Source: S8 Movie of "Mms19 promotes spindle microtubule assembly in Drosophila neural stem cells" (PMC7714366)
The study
The authors ask what Mms19 does during mitosis in ordinary diploid cells, using neuroblasts (neural stem cells) of third-instar larval brains. They compare wild type with Mms19P, a loss-of-function mutant caused by a P-element insertion in the gene.

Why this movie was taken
It is one of a set of live recordings used to follow spindle formation and time the early part of mitosis. It shows a neuroblast in a dissected Mms19P brain expressing EB1::GFP (green), a protein that binds and tracks the growing plus ends of microtubules. Single panel, spinning disk confocal, 63x objective; z-stacks (2 µm steps) were taken every 1 min. The printed clock runs from -12 to 24 min; 0 should be the onset of nuclear envelope breakdown (NEBD), which the authors recognise by GFP signal appearing in the nuclear region, dark until then. No scale is given for this movie.

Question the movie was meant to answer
In a neuroblast without functional Mms19, where and when do microtubules form relative to NEBD, and how does the spindle develop through division?

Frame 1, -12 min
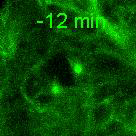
This neuroblast is a large stem cell that normally divides asymmetrically, renewing itself and budding off a smaller ganglion mother cell. It builds its spindle mainly from two centrosomes: as mitosis approaches, they recruit pericentriolar material and γ-tubulin, nucleate more microtubules and move to opposite sides of the nucleus. When the envelope breaks down, these microtubules gain access to the chromosomes, where chromatin- and augmin-dependent pathways can add more. EB1::GFP sits on growing plus ends, so its signal reports where microtubules are polymerising, on top of a diffuse cytoplasmic pool. In other work, Mms19 helps deliver iron–sulfur clusters to proteins and binds Xpd, which links it to the Cdk-activating kinase; the movie asks how spindle assembly runs without it.

The cell is now in prophase or just before it, with its nucleus still sealed: the nuclear region excludes EB1::GFP and is the darkest part of the cell. Both centrosomes are already active, as two compact EB1 foci, but both sit toward one side of the nucleus, only about 100° apart as seen from its centre in this plane. Growth is concentrated at these asters, one slightly brighter, with no microtubules visible inside the nucleus. Aster nucleation and the first part of centrosome separation therefore run without Mms19 function here; migration to opposite sides is still to be completed.

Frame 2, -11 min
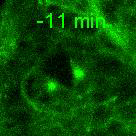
The two asters are swinging around the nucleus as a pair without moving further apart. One shifts slightly up the nuclear edge and the other down it, so the line between them tilts by roughly 20° while their spacing in the image stays nearly constant. Dynein at the nuclear envelope and cortex, pulling on astral microtubules, commonly moves centrosomes in this way. Rotation of the whole nucleus, or movement in depth, could look similar, so this may not be spindle-axis alignment yet.

The larger aster looks a little broader, with a weak EB1 extension running along the nuclear border, suggesting that plus ends grow over the envelope's outer surface, though one minute is too short to call this maturation. The nucleus still excludes EB1::GFP, so the envelope remains a barrier and detectable polymerisation stays centrosomal and cytoplasmic. In this mutant cell, the asters are therefore mobile as well as active well before NEBD.

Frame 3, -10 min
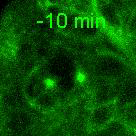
The asters keep turning around the nucleus in the same direction: the line joining them flattens by about another 14°, making roughly 32° in two minutes. This is a sustained turn, not jitter about a fixed axis. The long axis of the dark nuclear profile turns with them and stays roughly at right angles to the aster pair, so nucleus and centrosomes may be rotating as one unit, or the asters may be indenting the envelope as they move. Dynein at the envelope and cortex, pulling unequally on the two sets of astral microtubules, would probably drive either.

The centrosomes sit only about 4% farther apart than a minute ago, too little to show renewed separation by dynein or by kinesin-5, since movement in depth could account for it. The nucleus does now lie more squarely between them.

The larger aster is back to its starting size, so its widening a minute earlier was probably fluctuation and not maturation. The nucleus still excludes EB1::GFP, with no detectable polymerisation inside.

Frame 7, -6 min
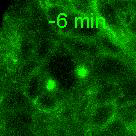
The centrosomes hold a stable arrangement around the sealed nucleus for most of this interval, then start to turn the other way. Their line stays within a few degrees of its -10 min angle until -7 min, then tilts back by roughly 10° in the last minute, to about its angle at -11 min. This is the first reversal of direction, so the pair can be pulled either way around the nucleus; uneven dynein pulling on astral microtubules is a likely cause. The dark nuclear profile turns with the asters, so rotation of the whole nucleus still fits.

The centrosomes move about 6% apart by -9 min and then change little, so separation appears largely paused. They remain only about 120° apart as seen from the nuclear centre, short of opposite.

Both asters remain strong and end slightly fuller, by around 15% in area. That could mark gradual centrosome maturation, with more γ-tubulin nucleating more growing plus ends, but the gain is small. The nucleus still excludes EB1::GFP; in this Mms19P cell, detectable microtubule growth concentrates at the centrosomes without visible assembly inside the nucleus.

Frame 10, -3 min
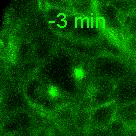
The two asters carry on turning back around the nucleus. Their line tilts by another 13° or so, fastest in the first minute and slower afterwards, and comes back to within about 5° of its angle at -12 min. Since -12 min the pair has therefore made one slow swing away and back, with a pause between, and has not advanced to a new axis. The dark nuclear profile swings with it and stays roughly at right angles to the pair, without a clear change in size or elongation. Rotation of nucleus and centrosomes together fits this well; uneven dynein pulling on astral microtubules could drive it.

The centrosomes also come slightly closer, by about 5%, mostly in the first minute, and now lie only about 105° apart as seen from the nuclear centre. Separation is therefore not advancing in this view, although tilt in depth could shorten the apparent distance. If the envelope opens with this geometry, both asters will face the chromosomes from the same side.

Both asters remain compact, without clear further growth. The nucleus still excludes EB1::GFP, so the envelope holds and no microtubule assembly is detectable inside.

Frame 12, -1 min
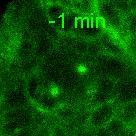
The nuclear barrier is beginning to leak before the printed NEBD. Signal in the nuclear region, about a third of the surrounding cytoplasmic level at -3 min, rises at each of the next two frames to about 60% by -1 min. By the authors' own criterion, GFP entering the nucleus, permeabilisation probably starts about -2 min. Fly mitosis is semi-closed: in cultured fly cells, nuclear pores become scarce while much of the envelope membrane persists in early prometaphase (PMC6003134), which would let soluble EB1::GFP diffuse in early. A shift of the nucleus in depth could contribute. The signal inside is diffuse, without lines or foci, so it suggests protein entry and not microtubule assembly around chromosomes.

The centrosomes move apart by about 6%, evenly over the two minutes, while their tilt changes by only a few degrees, so the turn has largely stopped. They are still only about 110° apart around the nucleus, so the envelope is opening before they reach opposite sides.

Both asters look smaller or dimmer. Movement in depth may contribute, so this does not establish reduced nucleation, but EB1 still concentrates at the two centrosomes.

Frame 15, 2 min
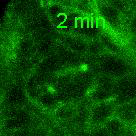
Microtubule growth now extends from one centrosome into the former nuclear space. By 2 min the upper aster has an EB1 streak about 70% as long as the distance between the centrosomes; it is absent at 0 min and only hinted at 1 min. It points about 20° away from the other pole, toward the place where the nucleus lay. That geometry suggests microtubules directed to the chromosomes, either centrosomal ones captured and stabilised there or chromatin- and augmin-dependent growth joining the aster; chromosomes are unlabelled, and growth along envelope remnants could look alike. Because both centrosomes entered NEBD on the same side of the nucleus, a half-spindle built this way starts out bent relative to the pole-to-pole line.

The lower aster becomes smaller and shows no matching extension, so assembly is uneven in this view. A separate streak beside the pair also sharpens; it could be astral microtubules or belong to a neighbouring cell.

The centrosomes end about 14% farther apart than at -1 min, after a partial return at 1 min, so separation continues after NEBD. No spindle yet links them. Diffuse nuclear signal rises gradually across 0 min, without a sharp step.

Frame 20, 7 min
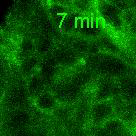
The upper centrosome's microtubules become one side of a bent, or kinked, spindle that then straightens. From 3 to 5 min the EB1 band arcs over the former nuclear region, still mostly 20–30° off the line between the poles; by 6–7 min it is broader and lies within about 5–15° of that line, its far end near the lower focus at 6 min. This supports the half-spindle reading at 2 min. The bend probably follows from centrosomes that had not reached opposite sides when the envelope opened, and it relaxes as they move apart and the axis turns. Kinked division axes also occur in fly embryos short of Mms19 (PMC5825849). Kinetochore capture, antiparallel crosslinking or augmin branching could align and thicken such fibres, but chromosomes are unlabelled.

The lower aster shrinks by 5 min and is barely detectable at 7 min, never showing a comparable bundle. It may nucleate less, as the basal aster does in normal neuroblasts, or be leaving focus. A complete, robust bipolar spindle is therefore not yet established.

Pole spacing rises about 7% by 3 min and then changes little, while the axis tilts by about 10° from 4 to 6 min. No anaphase is visible.

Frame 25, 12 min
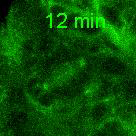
The spindle becomes clearly bipolar during this interval. The upper centrosome's band persists and fills out, and at 9 min a second compact EB1 focus becomes visible just beyond its far end. By 10–11 min the band extends almost to that focus, forming a spindle that is broad in the middle and tapers toward both poles. The lower centrosome had therefore probably moved out of focus at 7 min, so its fading then is poor evidence for lost nucleation. Microtubules from both poles are probably now crosslinked and attached to kinetochores, with augmin branching adding to the body, though the movie cannot separate these sources.

From 9 to 12 min pole spacing barely changes while the lower pole swings the axis by about 10°, probably through cortical dynein pulling on astral microtubules. Steady length without a midzone gap fits prometaphase or metaphase. Wild-type neuroblasts are often near or past anaphase onset by this time, so mitosis may be delayed here.

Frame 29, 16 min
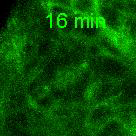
The spindle is holding at a steady length in a metaphase-like state, with no visible sign of anaphase. Pole spacing varies by only about 3% from 12 to 16 min, and the axis stays within roughly 4°, so the earlier swing of the lower pole has largely stopped. Cortical Pins–Mud–dynein anchoring, known from other neuroblasts, may now be holding the axis. Plus-end growth balanced by minus-end loss, and outward sliding by inward forces, would keep the length constant.

The EB1-rich body stays between the poles without splitting. By 16 min it is fainter, more rounded and clearly separated from the weakening lower focus; fewer growing plus ends or a slight tilt out of focus could explain this, so spindle disassembly is not established.

Lasting 16 min after NEBD without anaphase strengthens the case for delay, since wild-type neuroblasts commonly enter anaphase at around 10 min. Unattached kinetochores could be sustaining the spindle checkpoint, but neither chromosomes nor checkpoint proteins are labelled.

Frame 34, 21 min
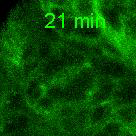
The spindle is becoming longer and slimmer, so it may be leaving its metaphase-like hold. Through 18 min it still has an oval EB1-rich body between two foci. By 20 min the body is narrower, and by 21 min it forms a thin band reaching close to both poles. Pole spacing ends about 10% greater than at 16 min, with most of the lasting gain after 18 min, while the axis shifts only a few degrees.

Kinesin-5 sliding antiparallel microtubules, perhaps with dynein pulling on the asters, could drive this elongation. Early anaphase is possible, but the change is slow and small, no central midzone or cleavage furrow is visible, and a tilted spindle levelling out would look similar. Anaphase onset therefore remains unproven without labelled chromosomes.

The body sharpens again at 20 min, so its fading at 16 min was not disassembly. This Mms19P cell maintains a bipolar spindle with growing plus ends 21 min after NEBD, further supporting mitotic delay.

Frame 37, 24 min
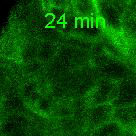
The spindle's growing plus ends are no longer detectable along its length. The EB1 band between the poles is already weaker at 22 min, when the poles are about 5% farther apart than at 21 min, and it is gone by 23 min. Over the same period the upper pole fades to a faint spot, and the lower one spreads into a diffuse patch. Neighbouring structures stay bright, so bleaching alone is a poor explanation.

A narrowed, lengthening spindle whose body then loses EB1 resembles the start of anaphase in other neuroblasts of this set, both wild type and Mms19P, where the body dims as the poles part. Anaphase onset near 21–22 min, as Cdk1 activity falls, is therefore plausible. But in a clear wild-type and a clear mutant example the poles separate by a quarter or more within a few minutes, whereas here no further separation can be measured once they blur. Spindle movement out of focus could explain both the fading and the missing elongation.

No central spindle or furrow is visible. The midzone signal is weak even in those other cells, so its absence here is poor evidence against division. Completion of division is not shown. This Mms19P cell did build a bipolar spindle, largely from centrosomal microtubules as far as can be seen, and kept it until at least 21 min after NEBD.

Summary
This neuroblast builds its spindle mainly from two centrosomal asters, where EB1::GFP marks growing plus ends. From -12 min both asters are active outside a sealed nucleus, but they sit toward one side of it. The pair turns one way around the nucleus until -10 min, pauses, then turns back from -7 to -3 min, with the nucleus turning too; dynein probably drives this. At -1 min the centrosomes are still only about 110° apart around the nucleus. The nucleus gains signal from -2 min, so the envelope was probably leaking just before printed NEBD. By 2 min one aster extends a bundle into the former nuclear space, about 20° off the line between the poles. The result is a bent half-spindle that straightens by 6–7 min. A bipolar spindle is clear by 9–11 min and holds a nearly steady length from 12 to 16 min. It narrows and becomes about 12% longer by 21 min, then its EB1 signal disappears by 23 min, through anaphase onset, disassembly or movement out of focus. No central spindle, furrow or daughter cells are visible. This long bipolar state suggests delay, since wild-type neuroblasts average 9.6 min from envelope breakdown to anaphase (PMC4058087).

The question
The movie answers this partly. Before NEBD, detectable microtubule growth is at the centrosomes and in the cytoplasm, never inside the nucleus (-12 to -3 min). Afterward, growth appears in the nuclear space within 1–2 min (2 min frame), continuous with one centrosome but aimed at the former nucleus and not at the other pole. A straight bipolar spindle follows by 9–11 min. In the wild-type recording of this set (S1 movie), both asters feed a bipolar spindle by 1–2 min and the spindle thins and lengthens by about 8 min. This mutant cell is therefore slower and less symmetric than that one control, although centrosome activity and bipolarity are not abolished. Development beyond metaphase is unresolved, because anaphase and cytokinesis are not shown through 24 min. One cell of each kind cannot give a rate, and unlabelled chromosomes leave chromatin-driven growth untested.

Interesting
1. The spindle starts out bent. Centrosomes that have not reached opposite sides when the envelope opens would explain it, and another Mms19P cell of this set (S3 movie) shows the same sequence. Slow centrosome separation, or an envelope opening too early for it, could be the cause. Confidence in the geometry is moderate, as only one plane is seen. Tracking centrosomes in three dimensions with a nuclear envelope marker, in mutant and wild type, would test this.

2. One centrosome forms a visible bundle first. This could reflect the apical–basal difference between neuroblast centrosomes, uneven access through envelope remnants, or unequal distance to the chromosomes. Confidence is low to moderate, as the other pole leaves focus around 7 min. Both asters also shrink from -6 to 12 min, but the wild-type asters shrink as their spindle forms too, so this need not be a mutant effect. Imaging with Centrobin or aPKC and a membrane marker would help separate these.

3. The spindle persists to at least 21 min, lengthens, then loses its signal. The checkpoint might hold it until a late anaphase. Delay is moderately likely; late anaphase is plausible from its likeness to the other recordings, and abnormal exit is a guess. Histone-RFP, cyclin B-GFP and Mad2 removal, with longer imaging, would test these.

